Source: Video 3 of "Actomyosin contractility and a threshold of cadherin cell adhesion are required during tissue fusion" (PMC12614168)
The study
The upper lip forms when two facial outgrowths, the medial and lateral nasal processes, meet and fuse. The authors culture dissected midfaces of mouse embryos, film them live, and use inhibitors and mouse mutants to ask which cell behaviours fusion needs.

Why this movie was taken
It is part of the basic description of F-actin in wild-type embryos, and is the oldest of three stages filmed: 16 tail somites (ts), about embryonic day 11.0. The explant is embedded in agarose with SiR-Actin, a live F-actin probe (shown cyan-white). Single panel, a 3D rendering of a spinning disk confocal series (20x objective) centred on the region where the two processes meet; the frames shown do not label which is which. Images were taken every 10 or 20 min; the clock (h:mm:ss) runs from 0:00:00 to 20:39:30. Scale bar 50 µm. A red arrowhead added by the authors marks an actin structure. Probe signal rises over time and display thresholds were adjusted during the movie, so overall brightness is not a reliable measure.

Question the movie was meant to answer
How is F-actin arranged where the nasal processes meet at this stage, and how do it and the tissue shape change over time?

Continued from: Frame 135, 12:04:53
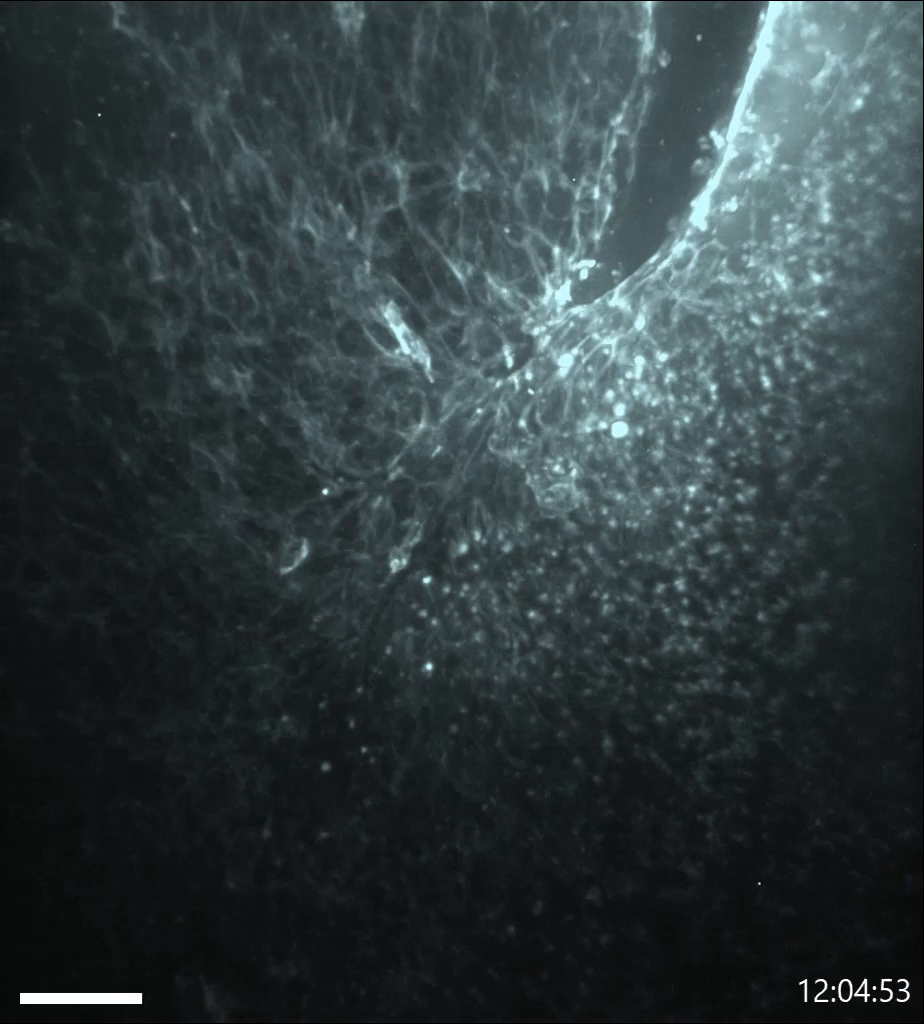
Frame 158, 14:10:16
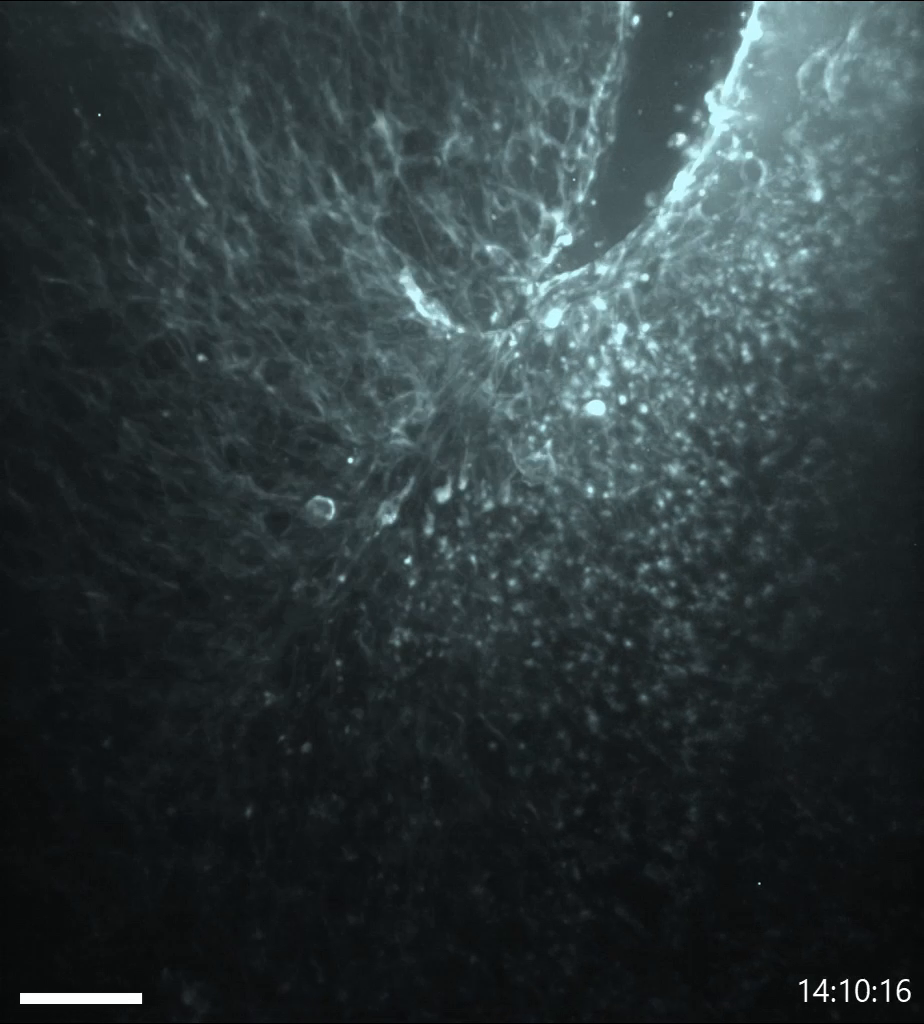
The tissue around the contact keeps drawing together, now forming a continuous actin arc below the gap, which still does not close. The vertex and the smooth ball come roughly 9-11 µm closer to the elongated cell opposite, and the straighter margin by a similar amount. The gap meanwhile opens by about another 5 µm in its upper part, so convergence and gap closure remain uncoupled.

By 13:48 the straight actin line along the seam bends toward the elongated cell, and by 14:10 a concave arc joins the two. Fine strands and teardrop-shaped cells or foci beneath it point toward the contact, as if tissue is being gathered there. A contractile arc could do this, but passive folding or tilt could also bring these structures into line. The dark crescent shrinks, weakening the idea of progressive separation.

The lower-flank crescent becomes a ring again by 12:48 and persists as a rounded cell, so its earlier collapse was probably reshaping or a depth change rather than death. The ball becomes elongated by 13:48, perhaps as debris bodies merge or split.

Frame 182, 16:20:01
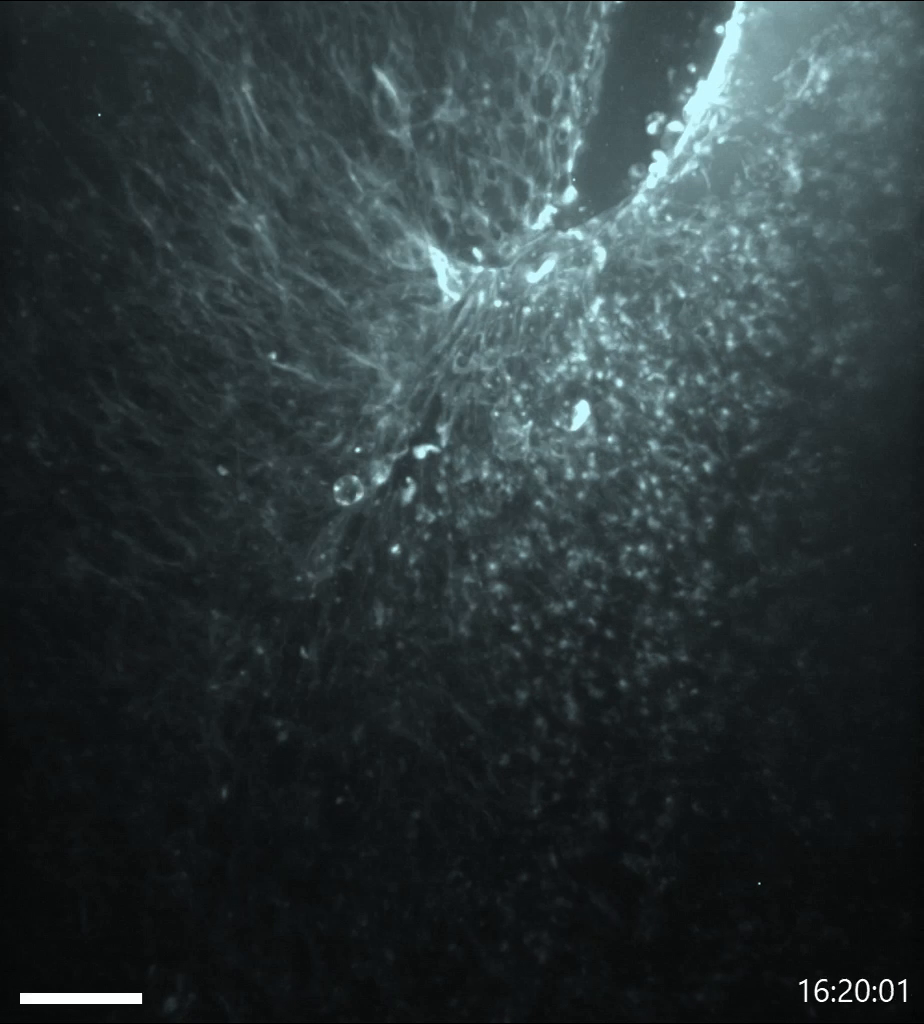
The tissues on either side of the seam now draw together across it while keeping their length along it, so this looks more like directional narrowing or infolding than general compaction. The rounded lower-flank cell comes about 20 µm closer to both the ragged cell and the intensely labelled body on the other side, yet its roughly 90 µm distance from the elongated cell hardly changes. The fan of strands below the arc becomes a tighter, nearly parallel bundle by 15:36, and a narrow dark crease sharpens along the seam by 16:20. Deepening of a furrow would explain both, though tilt or local separation could contribute.

The arc looks faint at 14:31 but is intense again by 15:15, and its span shortens as the vertex approaches the elongated cell. Contraction is plausible, but passive folding would also shorten it. The gap remains open.

The rounded cell has persisted since 12:48, making mitosis unlikely. More rounded bodies protrude from the curved margin, favouring continued extrusion or blebbing.

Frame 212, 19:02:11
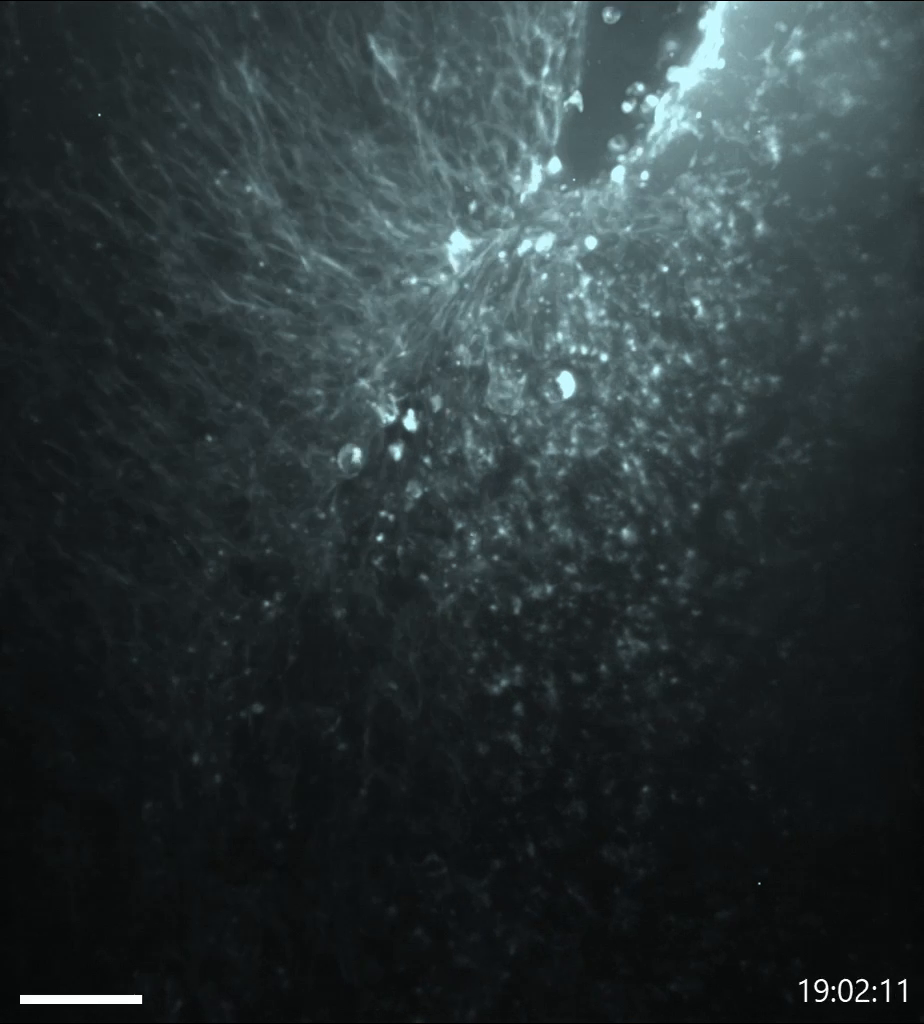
Tissue draws together across the seam for less than another hour and then stops, at about the time the actin arc below the gap begins to fade. The rounded lower-flank cell comes roughly 7 µm closer to the intensely labelled body opposite by 17:14, then keeps that spacing to 19:02, while its distance from the elongated cell hardly changes throughout. The arc is distinct until about 17:14, faint by 17:41, still traceable as a weak concave edge near 18:40, and replaced by oblique strands by 19:02. This timing fits a pull exerted through the arc, but tissue that has simply reached its limit would also stop, and the arc may have partly left the sampled depth. The straighter margin still shifts several micrometres toward the elongated cell, so movement in the upper flank continues.

The narrow crease does not extend into a continuous furrow. It becomes a dark pocket holding compact bodies by 17:41, which weakens the infolding reading and favours local loosening with debris.

The curved margin's once-continuous actin edge becomes ragged by 19:02, with more rounded bodies in the still-open gap, probably through continuing cell shedding. The rounded lower-flank cell now contains an intense focus, perhaps engulfed debris or its own condensation.

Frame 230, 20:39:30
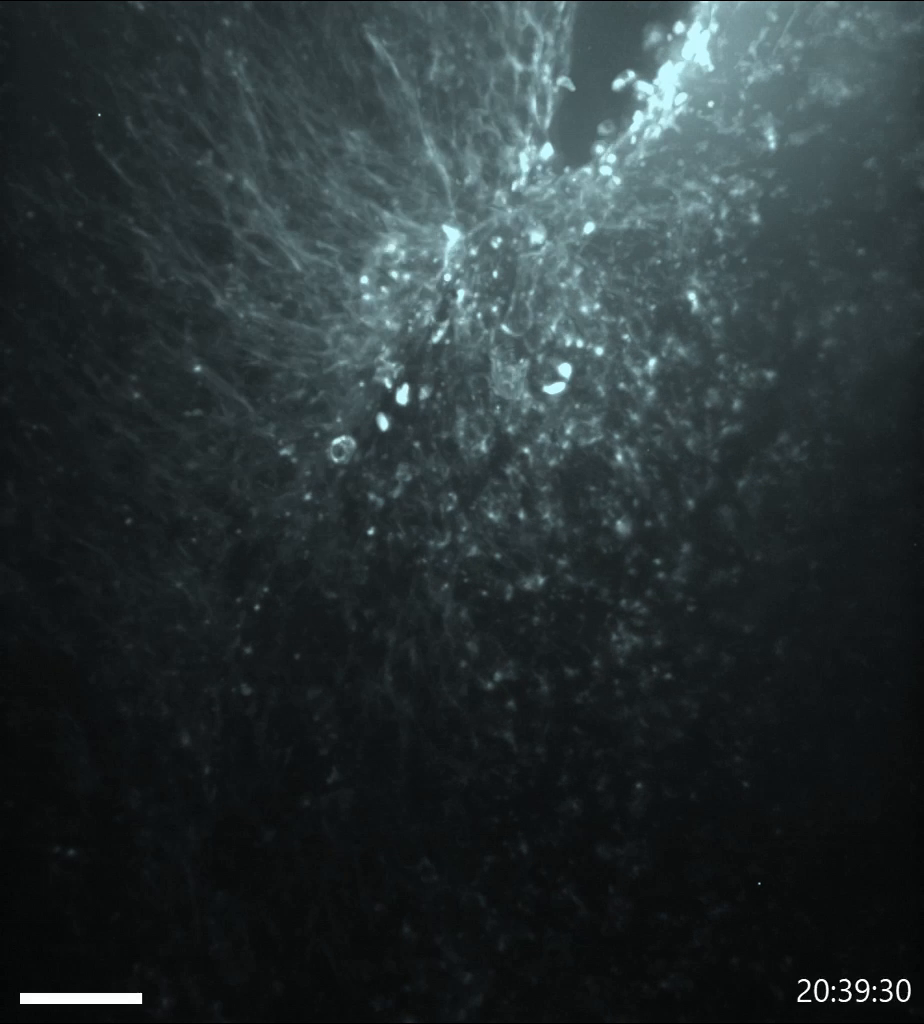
Tissue on the two sides of the seam stays at rest while the actin-rich tissue below the vertex breaks up. The rounded lower-flank cell, the elongated cell and the intensely labelled body opposite keep nearly the same spacing, as the first and last have since about 17:14, and the gap stays open with its vertex in place.

The oblique strands beneath the elongated cell thin from 19:50, and by 20:39 a dark strip lined with compact foci reaches from the earlier pocket almost to that cell. Local loosening, with cells fragmenting or being cleared, fits best, though superficial cells leaving the sampled depth could look similar. A long actin strand running from the elongated cell into the flank above becomes distinct by about 19:50, perhaps a tensed process or newly exposed cell border. The body opposite becomes two-lobed, favouring fragmentation, whereas the rounded cell loses its intense focus, weakening the idea of its own condensation.

Over the movie, tissue gathered around the contact under changing actin arrangements, without the gap zipping shut. No cable persists throughout, but margin shortening early on, and cross-seam convergence that ended as the arc faded, leave actomyosin pulling plausible.

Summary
The upper lip forms as two nasal processes, each mesenchyme wrapped in epithelium, adhere and then clear their shared seam. Here they already touch at 0:00, below an open gap. Smooth actin bundles line the gap's curved margin, finer strands the opposite one, and both meet in an actin-rich vertex cluster. In the first 3 hours both margins shorten along their length by very roughly 15-25%, with no actin mark lost into the vertex, and the upper flank compacts by about 50 µm by 4:03. The gap narrows from about 60 to roughly 30-35 µm by 8:43, first mainly as the straighter margin advances, then the curved one. Meanwhile the vertex cluster breaks into beads, and foci replace fine cell outlines within the curved-margin process from about 7:00. Near 10:00 narrowing stops and tissue below the contact pauses. It then gathers again while the gap reopens by roughly 10 µm in its upper part. A straight actin line forms by 11:43 and a concave arc joins vertex and elongated cell at 14:10. The arc fades from about 17:41, and convergence across the seam stops near 17:14. Rounded bodies and compact foci collect along the curved margin and seam to 20:39. The vertex comes about twice as close to the elongated cell, yet the gap never zips shut.

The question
Partly answered. F-actin is arranged as a continuous, multi-strand edge around the curved margin, running into the vertex and along the seam (0:00, 4:03). It later becomes a branched mesh (7:21-8:43), then a straight line and arc (11:43-14:10), and finally ragged foci (19:02-20:39). Meanwhile tissue shape changes by convergence on the contact, not by zippering. These structures could be contractile cables: the actin-lined margins shorten early, the arc's span shortens as tissue gathers, and cross-seam convergence ends as the arc fades. Against a simple purse string, the gap reopens while tissue still converges, and tilt or sampled depth could mimic some shape changes. In a younger explant of the same study treated with blebbistatin, the tissue outline looked little changed over 10 hours, which makes a role for myosin plausible but does not test this stage. The movie does not show tension, myosin, or which process is which. No arrowhead could be found in the movie file, so I cannot say which structure the authors meant.

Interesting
1. Gathering around the contact is uncoupled from gap closure after about 10:00: the vertex approaches the elongated cell while the margins move apart. Tissue deeper in the processes may drive fusion, rather than the gap's rim. Moderately sure; tilt remains possible. Test by tracking nuclei in 3D, cutting the arc by laser to measure recoil, and inhibiting myosin II locally.

2. The two sides become different: from about 7:00, and strongly by 10:00, the curved-margin process fills with small actin foci, while the opposite flank keeps strands, many pointing toward the contact by 20:39. Similar foci appear late on part of one process in a younger explant, so time in culture or probe uptake may contribute; different cell types, mechanical alignment or a change in sampled layer are also possible. Sure of the difference, unsure of its cause. Test with genetic F-actin and tissue markers plus a viability dye, comparing freshly fixed embryos.

3. Rounded bodies accumulate on the curved margin from 10:43, and compact bodies lie along the lower seam from about 14:10, in a dark pocket by 17:41. Extrusion and death may clear epithelium, or culture may cause damage. Moderately sure of shedding, unsure of death. Test with a caspase reporter, epithelial membrane label and caspase inhibition.

